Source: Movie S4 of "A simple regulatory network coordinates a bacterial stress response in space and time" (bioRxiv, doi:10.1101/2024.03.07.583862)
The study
The authors grow E. coli in microfluidic growth trenches, supply hydrogen peroxide (H2O2) in continuously flowing medium, and follow growth and OxyR-regulated promoter activity in single cells by time-lapse microscopy.

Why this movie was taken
It compares two ways of delivering H2O2 to cells lacking katG, the gene for a catalase that scavenges H2O2. Grey signal is CFP fluorescence from a PgrxA transcriptional reporter, where grxA is an OxyR-regulated gene; brighter means more reporter per cell. Two fields are stacked, each with a row of vertical trenches holding single-file cells. By the caption, the top field received H2O2 gradually (raised from 25 to 50 to 100 µM) and the bottom field suddenly (a step to 100 µM). The panels carry no treatment labels, and the exact times of the dose steps are not given. The printed clock runs from -144 to 198 min, with images every 3 min; treatment starts at 0 min. Scale bar 10 µm.

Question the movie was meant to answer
How do reporter brightness, cell growth and survival in katG-deleted cells compare between gradual and sudden H2O2 treatment, over time and along the trench?

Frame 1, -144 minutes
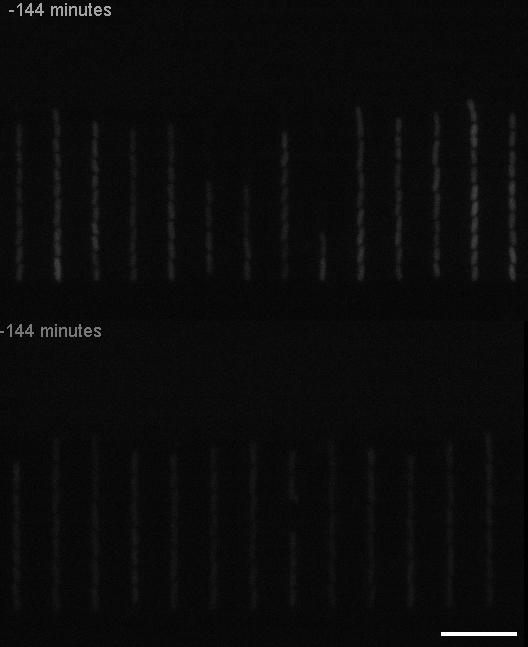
These E. coli cells live as single files in dead-end trenches, fed by diffusion from medium flowing past the open ends. Their even lower ends and ragged upper ends suggest that the mouths are at the top; growth should push surplus cells out there. H2O2 crosses membranes readily and damages iron-containing enzymes and, through Fenton chemistry, DNA. OxyR senses it by forming a disulfide, then switches on defence genes including grxA, whose promoter drives CFP here. Without KatG, these cells must rely mainly on the peroxidase AhpCF, which needs NADH and saturates at low micromolar H2O2. The experiment asks whether a gradual rise lets them build enough defence to withstand 100 µM, and whether cells near the mouth shield deeper ones by consuming peroxide.

At this point, before the marked treatment, PgrxA output is low in both fields and the cells are short rods, with no filaments evident. Most trenches are well filled, though a few in the upper field are only partly occupied. The upper-field cells are already somewhat brighter and vary between trenches. That could reflect different basal OxyR activity, earlier exposure or unequal imaging, so each field needs comparison with its own baseline. Growth cannot be judged from one frame.

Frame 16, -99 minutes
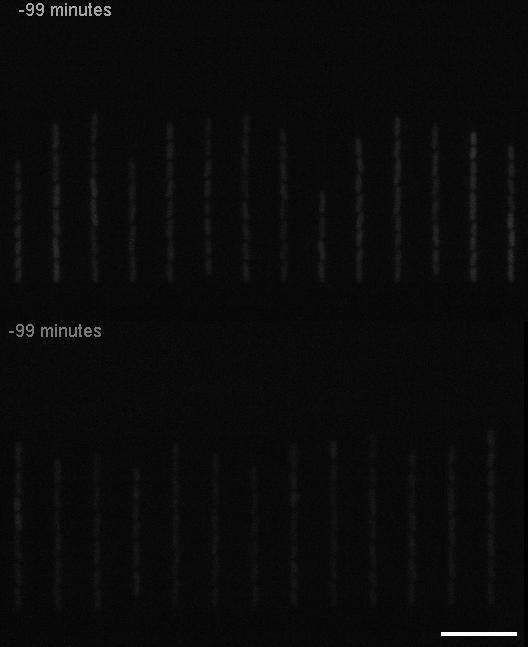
Both populations are growing before treatment, and the lower ends of the files stay put while the upper ends advance. This supports the mouths being at the top. In the upper field, the shortest file nearly doubles in 45 minutes and the two other part-filled trenches lengthen by about two-thirds to three-quarters, giving a doubling time of roughly 50–60 minutes. Longer files repeatedly extend and then drop back as the mouth-end cells are apparently swept away, so their length understates growth. In the lower field, growth closes a gap between cells in one trench.

PgrxA-CFP fades gradually in the upper field, most clearly in its brighter trenches, while the lower field stays dim. Growing cells probably dilute stable CFP made earlier, faster than they replace it, as OxyR output settles after loading or previous culture. Photobleaching could contribute. The initial difference between fields is thus shrinking, so the baseline is best taken close to 0 min.

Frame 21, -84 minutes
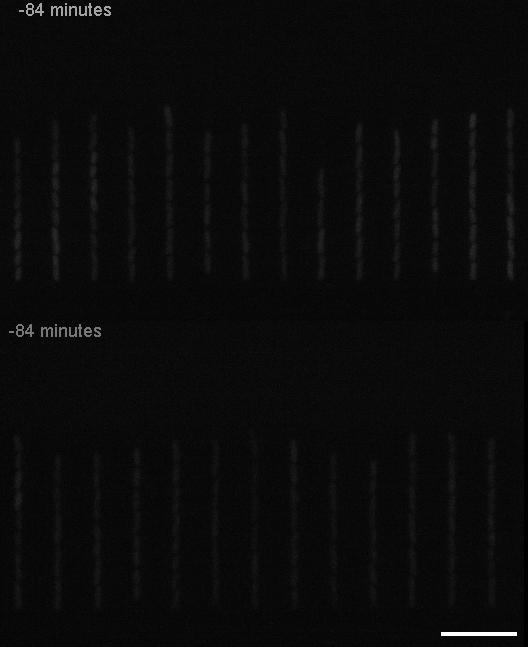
Both populations keep growing steadily, and the lower field can now be timed as well. Two of its files that lose no cells lengthen by roughly a fifth to a quarter in 15 minutes, matching the three part-filled files in the upper field. This gives a doubling time of about 45–65 minutes in both, so the two fields seem to be heading toward treatment with similar growth rates. Full files extend toward the mouth over several images, then shorten abruptly within one interval as their end cells are lost, for example in the second trench of each field.

Brighter stretches within files lengthen or shift toward the mouth as the cells around them grow, as in the upper field's third and last trenches. Related cells probably inherit CFP from a common ancestor, so this patchiness need not mean that those cells sense more peroxide now. Overall PgrxA signal drifts only slightly down in the upper field and stays low in the lower, with no sign of OxyR induction or of a gradient along the trench.

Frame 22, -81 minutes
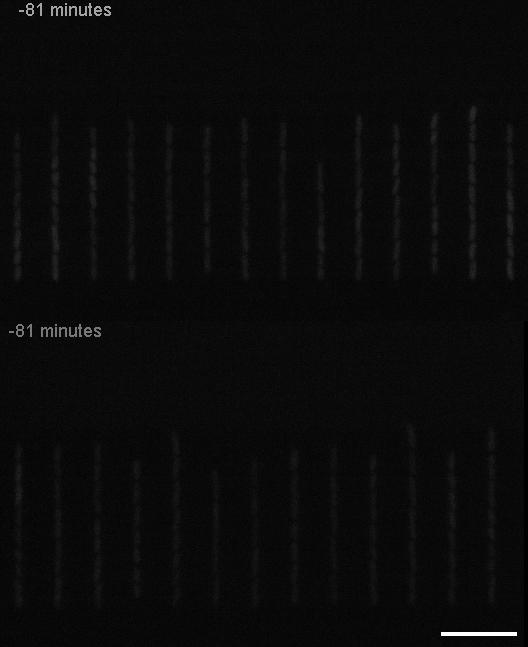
Growth and cell turnover continue in both fields, and over three minutes turnover is the more visible. About four upper files and six lower ones shorten at the mouth, mostly by 1–2 µm, though two neighbouring lower files lose about 4 µm. The remaining files advance by a few percent, which fits the doubling time already estimated but is too short an interval to refine it.

The upper field's third trench shows that shortening is loss, not shrinkage: its dim mouth-end segment disappears, while its brighter group persists and shifts slightly toward the mouth. In the fifth trench, the protruding, slightly tilted end cell is gone, probably pulled away by the flow once it extended past the mouth.

PgrxA-CFP does not change measurably in either field, as expected without added H2O2. Because cells nearest the mouth are regularly replaced, later comparisons along the trench will need to follow lineages rather than fixed positions.

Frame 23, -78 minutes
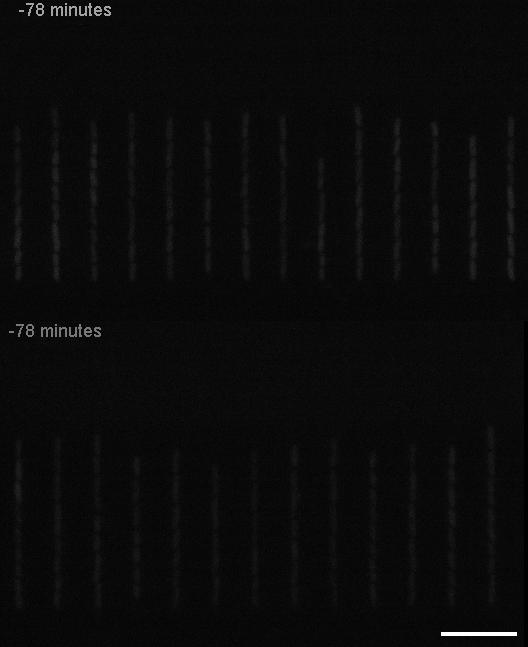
Both populations keep growing, and this interval supports the idea that the flow removes cells once they protrude far enough. Only four files shorten, and all were among the longest three minutes earlier: the twelfth and thirteenth upper files, by about 1 and 4 µm, and the fifth and eleventh lower files, by roughly 2.5–3 µm each. The remaining files mostly advance or hold steady. Other long files, such as the second and tenth in the upper field, remain, so the moment of loss probably varies with how firmly the end cell is held.

In the twelfth upper file, the outermost part of the brighter mouth-end group disappears, while the part below it survives and is pushed about 1 µm outward by growth deeper in the trench. The short ninth file loses nothing and lengthens by about 3–4%, matching the earlier doubling time.

PgrxA-CFP is unchanged in both fields, so losing end cells does not measurably alter OxyR activity in those that remain.

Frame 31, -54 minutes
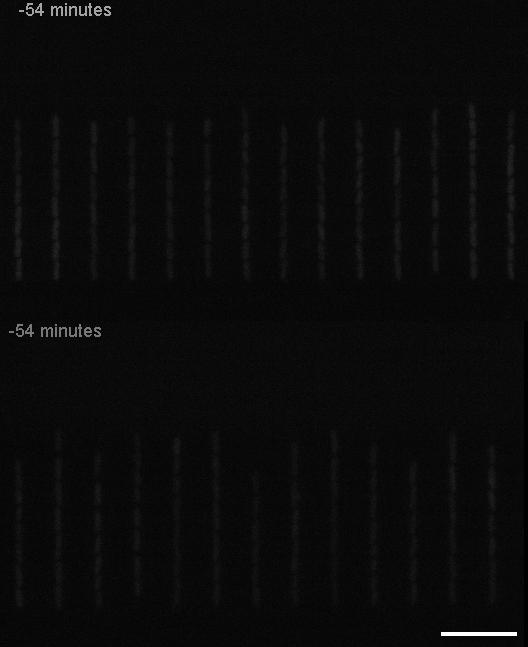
Balanced growth continues in both fields, and the upper field's ninth file gives the cleanest measure so far. It gains about a third in length (roughly 16 to 21 µm in 24 minutes) without visible loss, so its cells double in about 60 minutes. The trench is now filled like its neighbours, so it will probably soon start losing cells too.

The thirteenth upper file completes a turnover cycle: it extends until about -66 minutes, loses roughly 2.5 µm within the next three minutes, then regrows past that point by -54. Growth thus sets the slow extension, while flow probably causes the sudden loss.

The brighter group in the last upper trench spreads toward the mouth, and the lower field's first file no longer shows its brighter mouth-end stretch. Growth is therefore carrying older PgrxA-CFP differences outward and, in that lower file, probably out of the trench. The upper field is at most slightly dimmer, with no OxyR induction visible in either field.

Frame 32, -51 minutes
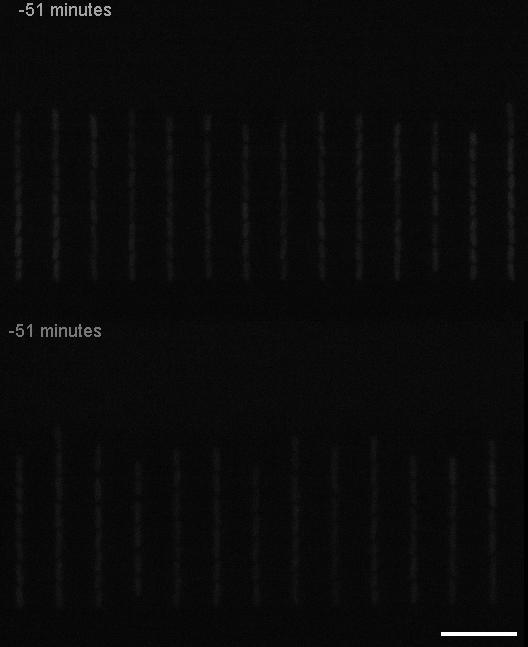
Growth and sudden loss at the mouth still balance each other, and this interval strengthens the case that loss depends on how far a file protrudes. In the upper field, the three longest files shorten: the seventh and twelfth by roughly 2 µm and the thirteenth by about 4 µm. In the lower field, five of the six longest shorten: the fourth and twelfth by nearly 4 µm, the fifth, sixth and ninth by about 1.5–2.5 µm. Only the second keeps its protruding cells. The larger losses probably remove more than one cell at once.

The thirteenth upper file has now lost end cells twice in about 12 minutes, so cells at its mouth are replaced faster than one doubling. The ninth is still intact, and most files without loss advance by 3–4%, consistent with the 60-minute doubling.

PgrxA-CFP stays at baseline in both fields, so this turnover reflects unstressed growth, not damage.

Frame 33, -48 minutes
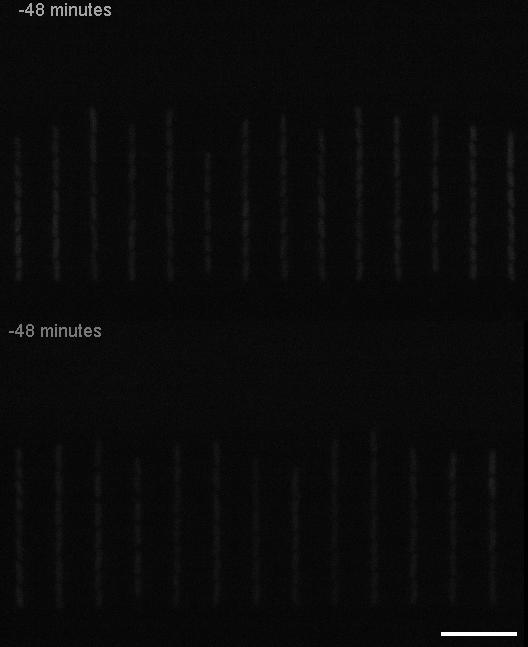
Both populations continue growing and shedding cells, and the longest files again lose most. In the upper field, the five longest (first, second, fourth, ninth and last) shorten by about 2–4 µm; the ninth, intact until now, loses its first cells roughly as expected after filling its trench. In the lower field, three of the four longest shorten: the second by about 2.5 µm, the eighth by 4 µm and the last by 1.5 µm, while the tenth holds on.

The sixth upper file qualifies the length rule. It was only of middling length, yet it loses about 6 µm, probably two or more cells, and its remaining cells now sit about 1 µm off the closed end. The departing cells may have dragged the file outward, or these cells may be loosely held. Their continued presence and unchanged brightness argue for mechanical loss, not death.

Files without loss advance by about 3–4%, and PgrxA-CFP stays at baseline in both fields, with no OxyR induction visible.

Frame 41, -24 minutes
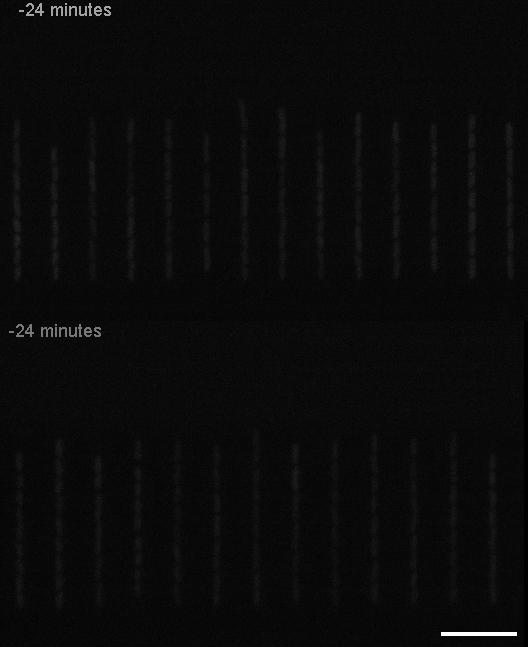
Flow removes the outermost cells once growth carries them out of their trenches, and the lower field's ninth file now shows this directly. By -39 minutes its mouth end has grown well past the opening and bends sideways toward the eighth trench; three minutes later it is gone, with roughly 8 µm lost. The remaining cells then lengthen by nearly a fifth in 12 minutes, so they were not harmed. Smaller tilts in the same direction appear in the last upper file before it loses 5–6 µm after -36, and in the seventh now, which point to drag from the flow.

The sixth upper file regrows by about a fifth before shedding again, yet its gap at the closed end persists. Three minutes' dragging alone may not explain that gap, since the twelfth has a similar one.

Growth still implies doubling in roughly 45–60 minutes in both fields. PgrxA-CFP remains low, perhaps slightly dimmer in the upper field, with no OxyR induction or gradient along the trench.

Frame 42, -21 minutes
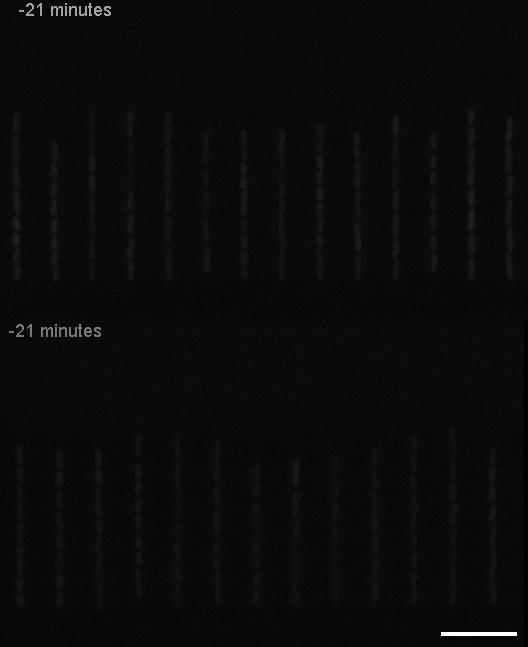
Growth keeps pushing mouth-end cells outward, and the flow removes those that protrude most. The upper field's seventh file, whose outer end tilted three minutes ago, has now lost about 4 µm and stands straight, supporting the idea that this tilt marks cells being dragged by the flow. The next two longest upper files, the eighth and tenth, each lose roughly 2.5 µm. In the lower field the longest file, the seventh, loses most, nearly 5 µm.

Length is still not the whole story: the lower field's twelfth file, its second longest, only extends, while shorter ones lose 1–2 µm. Losses fall together in the lower seventh to tenth files, so a departing cell may knock its neighbours loose, though chance could explain this.

Files without loss mostly advance by about 3–5%, matching the earlier doubling time. PgrxA-CFP remains at baseline in both fields, so OxyR is still not visibly induced.

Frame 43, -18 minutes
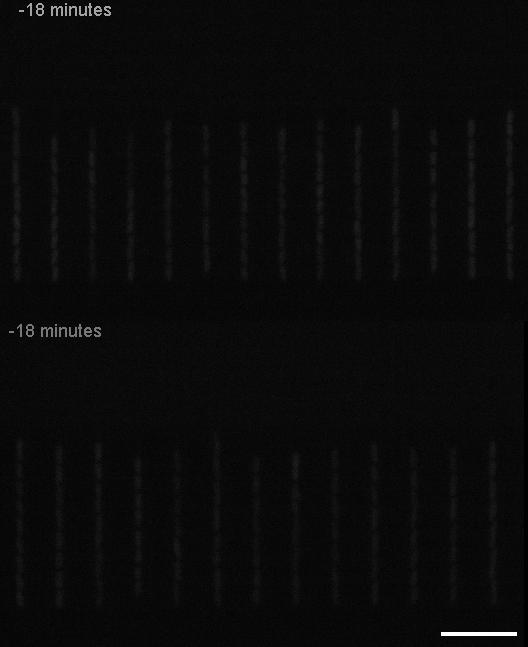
Growth and flow still set file length, and this interval supports the rule that cells protruding furthest are lost first. In each field, the four files that reached furthest at the mouth three minutes ago are the ones that clearly shorten: the third, fourth, fifth and thirteenth in the upper field, and the fourth, fifth, eleventh and twelfth in the lower, by roughly 1–3 µm each. The lower twelfth, which had held on through the last round, is now among them. Several of these are neighbours, but all were long, so protrusion explains the grouping without needing departing cells to knock others loose, as I suggested earlier.

The fourth upper file loses its brighter mouth-end group, leaving dim cells at its tip. Flow has thus removed inherited PgrxA-CFP along with its carriers; the remaining cells did not switch the promoter down.

Files without loss advance by about 3–4%, and PgrxA-CFP is otherwise unchanged in both fields.

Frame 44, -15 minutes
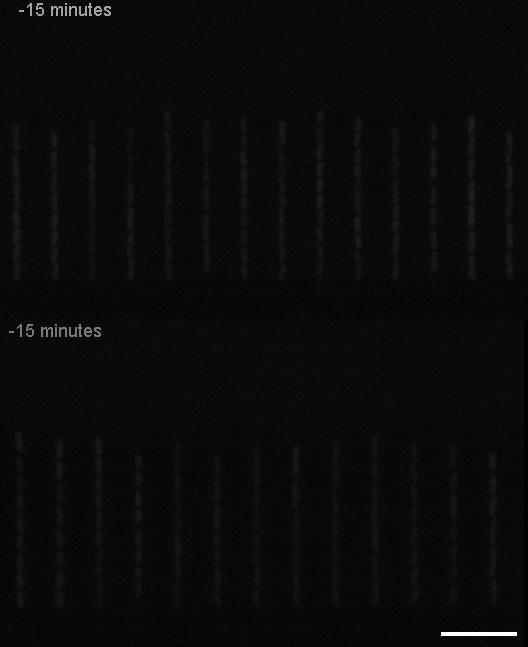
Growth and flow still balance in both fields, and cell loss again falls on the files that protrude most. In the upper field, the three longest files three minutes ago (first, eleventh and last) are the only ones to shorten, by roughly 2–3 µm each, about one cell or slightly more. In the lower field, the longest file, the sixth, loses nearly 3 µm and the last about 1.5–2 µm, while the first, of similar length to the last, holds on and extends. Protrusion therefore predicts which cells are at risk better than the exact moment they leave.

The eleventh upper file loses its brighter mouth-end cell while the dimmer cells below remain, another case of inherited PgrxA-CFP leaving with its carrier.

Most intact files advance by about 3–5%, so growth remains as fast as before. PgrxA-CFP is otherwise at baseline, with no visible OxyR induction.

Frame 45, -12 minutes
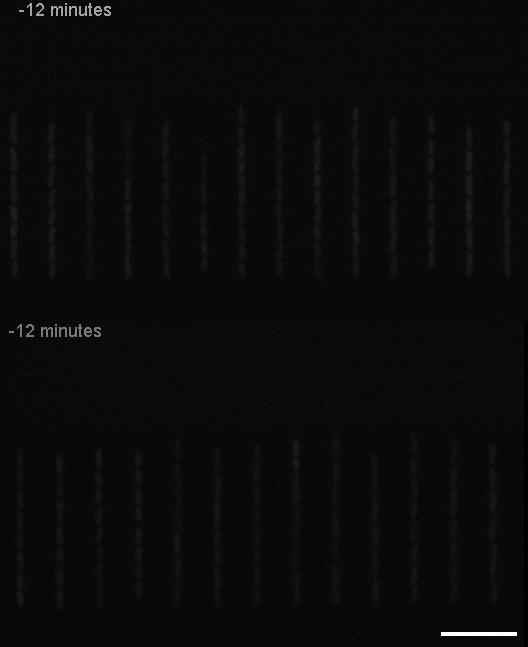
Growth and flow still set file length in both fields. The lower field fits the protrusion rule exactly: its four longest files three minutes ago (first, second, third and tenth) are the ones that shorten, each by about 2–2.5 µm. The first, which held on last time, is now among them. In the upper field, two of the longest files, the fifth and ninth, and the thirteenth lose roughly 1–1.5 µm, while the similarly long seventh extends.

The sixth upper file is again the exception. Though only of middling length, it loses about 4.5 µm, probably two cells, as it lost 6 µm around -48. Repeated large losses suggest that this trench holds its cells loosely. The gap at its closed end fits, but the twelfth has a similar gap and simply grows, so the gap alone does not predict loss. The sixth's remaining cells look unchanged.

Most other files advance by about 3–6%, and PgrxA-CFP stays at baseline, with no visible OxyR induction.

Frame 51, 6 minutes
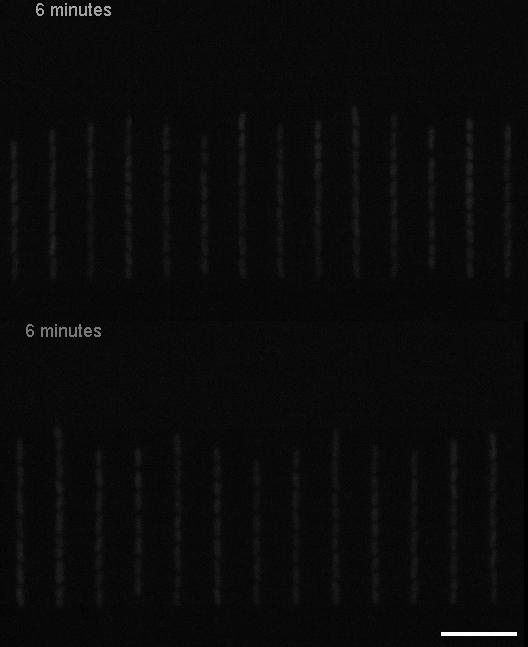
H2O2 delivery begins at 0 min, and the lower, suddenly dosed cells stop growing almost at once. Both fields grow normally up to that point, by about 3–5% per three minutes. Lower files that lose no cells then gain only about 1% by 3 min and under 1% more by 6 min. Shedding also nearly stops: only the seventh clearly shortens, by about 3.5 µm, while the protruding second and ninth barely move. H2O2 is probably outpacing AhpCF and inactivating metal-dependent and thiol-dependent metabolic enzymes, which would act before any new protein could.

Upper cells falter too, but mildly: undisturbed files gain about 3.4% by 3 min and 2.4% in the next three, a little over half their usual pace. At least seven lose about 2–4 µm over the six minutes, as expected while growth still pushes cells out.

PgrxA-CFP has begun to rise by 6 min, by roughly 15–20% in the upper field and 30% in the lower since 0 min, more than earlier fluctuation. This is probably the first OxyR induction, delayed by CFP synthesis and maturation. Neither field yet shows a marked gradient along the trench.

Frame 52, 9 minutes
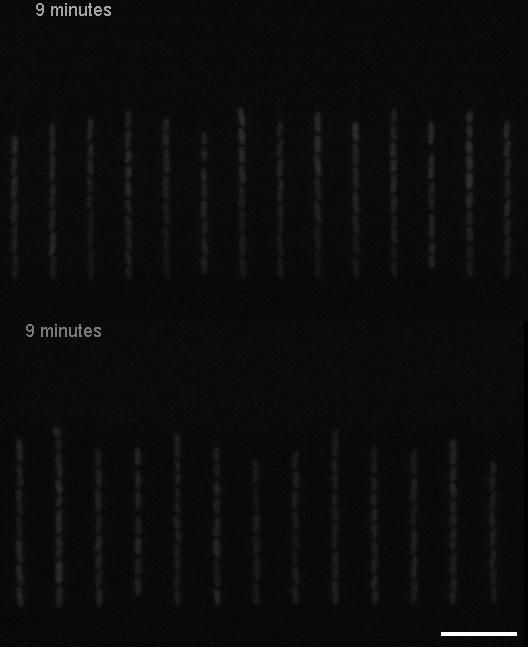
The lower population, presumably hit at once by 100 µM H2O2, has essentially stopped growing: its undisturbed files gain about 0.4% in three minutes, a tenth of their earlier pace. Upper files instead recover from their brief dip and gain about 2–5%. The lower last file loses about 3.5 µm, and the second's tip cell bends sideways yet stays, so flow can still pull on protruding cells, but little growth replaces them.

So abrupt an arrest probably reflects enzyme inactivation by peroxide that AhpCF cannot clear without KatG; in other work ΔkatG cells also lost growth completely at 100 µM (PMC9827559). In the upper field, cells at the presumed starting dose of 25 µM apparently keep damage low enough to grow. The tenth upper file's roughly 2 µm loss is ordinary shedding.

OxyR induction is now plain in both fields, with PgrxA-CFP about 40–45% brighter than three minutes ago. Arrested lower cells thus still transcribe and translate, and respond all along the trench. In the upper field mouth cells lead, about one and a half times as bright as deep ones, so a gradient is forming. Cell bodies remain intact, so lower cells are arrested, not visibly lysed.

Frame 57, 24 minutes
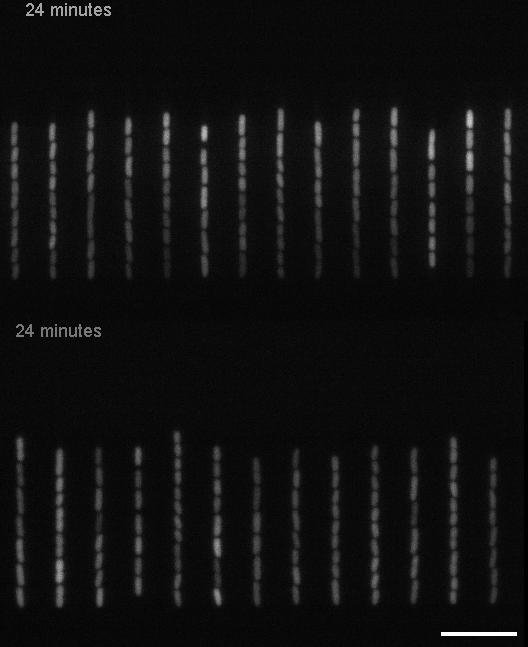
OxyR is now strongly active in both fields, but only the upper cells respond while still growing. The upper first file lengthens by about a fifth between 9 and 21 min before losing roughly 2 µm, a doubling time near 45 minutes, so the early dip is over. Lower files barely lengthen, and shedding stops after the ninth and second lose their tips by 15 min, so the arrest is sustained, without visible lysis.

In most upper files, such as the fifth and thirteenth, CFP is brightest toward the mouth, typically two to three times the closed-end level. Outer cells are probably consuming peroxide through AhpCF and sheltering deeper ones. The short sixth and twelfth files are brighter deep down, perhaps because fewer cells shield them. Upper CFP is already levelling off in deep and middle cells as it is diluted by growth, which suggests the first burst of PgrxA output is easing.

The lower field shows the opposite, shallower gradient: all files but the last are at least slightly brighter near the closed end, typically by about a quarter. Outer cells there probably suffered more damage and made less CFP. Averaged over whole files the two fields are about equally bright, but lower cells dilute nothing, so their actual synthesis is smaller.

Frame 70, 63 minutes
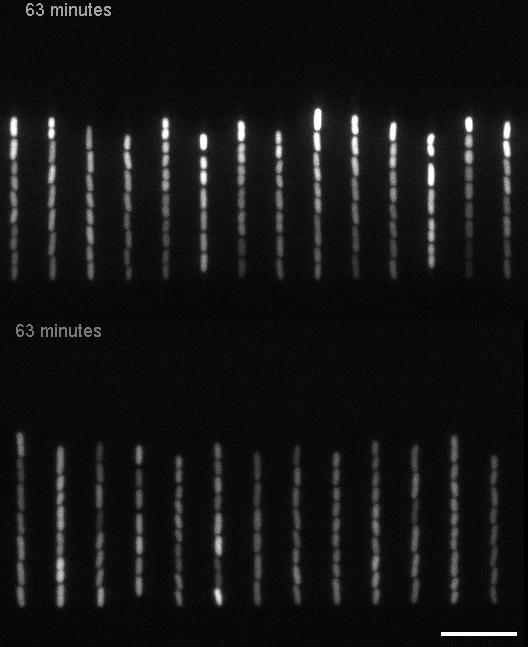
The upper population renews its OxyR response while still growing, though growth slackens. After a plateau to about 39 min, PgrxA-CFP climbs again in deep, middle and mouth cells of the upper field. A later renewal so widely shared points to a dose step rather than separate cell histories. Undisturbed files keep their usual 4% per three minutes until about 51 min, then slow to about 3% by 60–63, so peroxide now costs them roughly a quarter of their growth. The twelfth file still lengthens by nearly a quarter between 36 and 57 min.

The mouth-to-deep gradient survives cell replacement. The thirteenth file's bright protruding end is swept away between 51 and 57 min, and cells moving up behind it brighten as they near the mouth. Position therefore matters more than inherited CFP, supporting shielding by outer cells. The sixth and twelfth files remain comparatively bright deep down, as weaker shielding would predict.

Lower cells remain almost locked in place, with most files lengthening only about 1–3% in 39 minutes. Yet they go on making CFP, which rises by about a third until roughly 45 min and then stops. The fifth's tip leaves by 27 min. Survival is unresolved: intact, CFP-retaining cells may be arrested or dead.

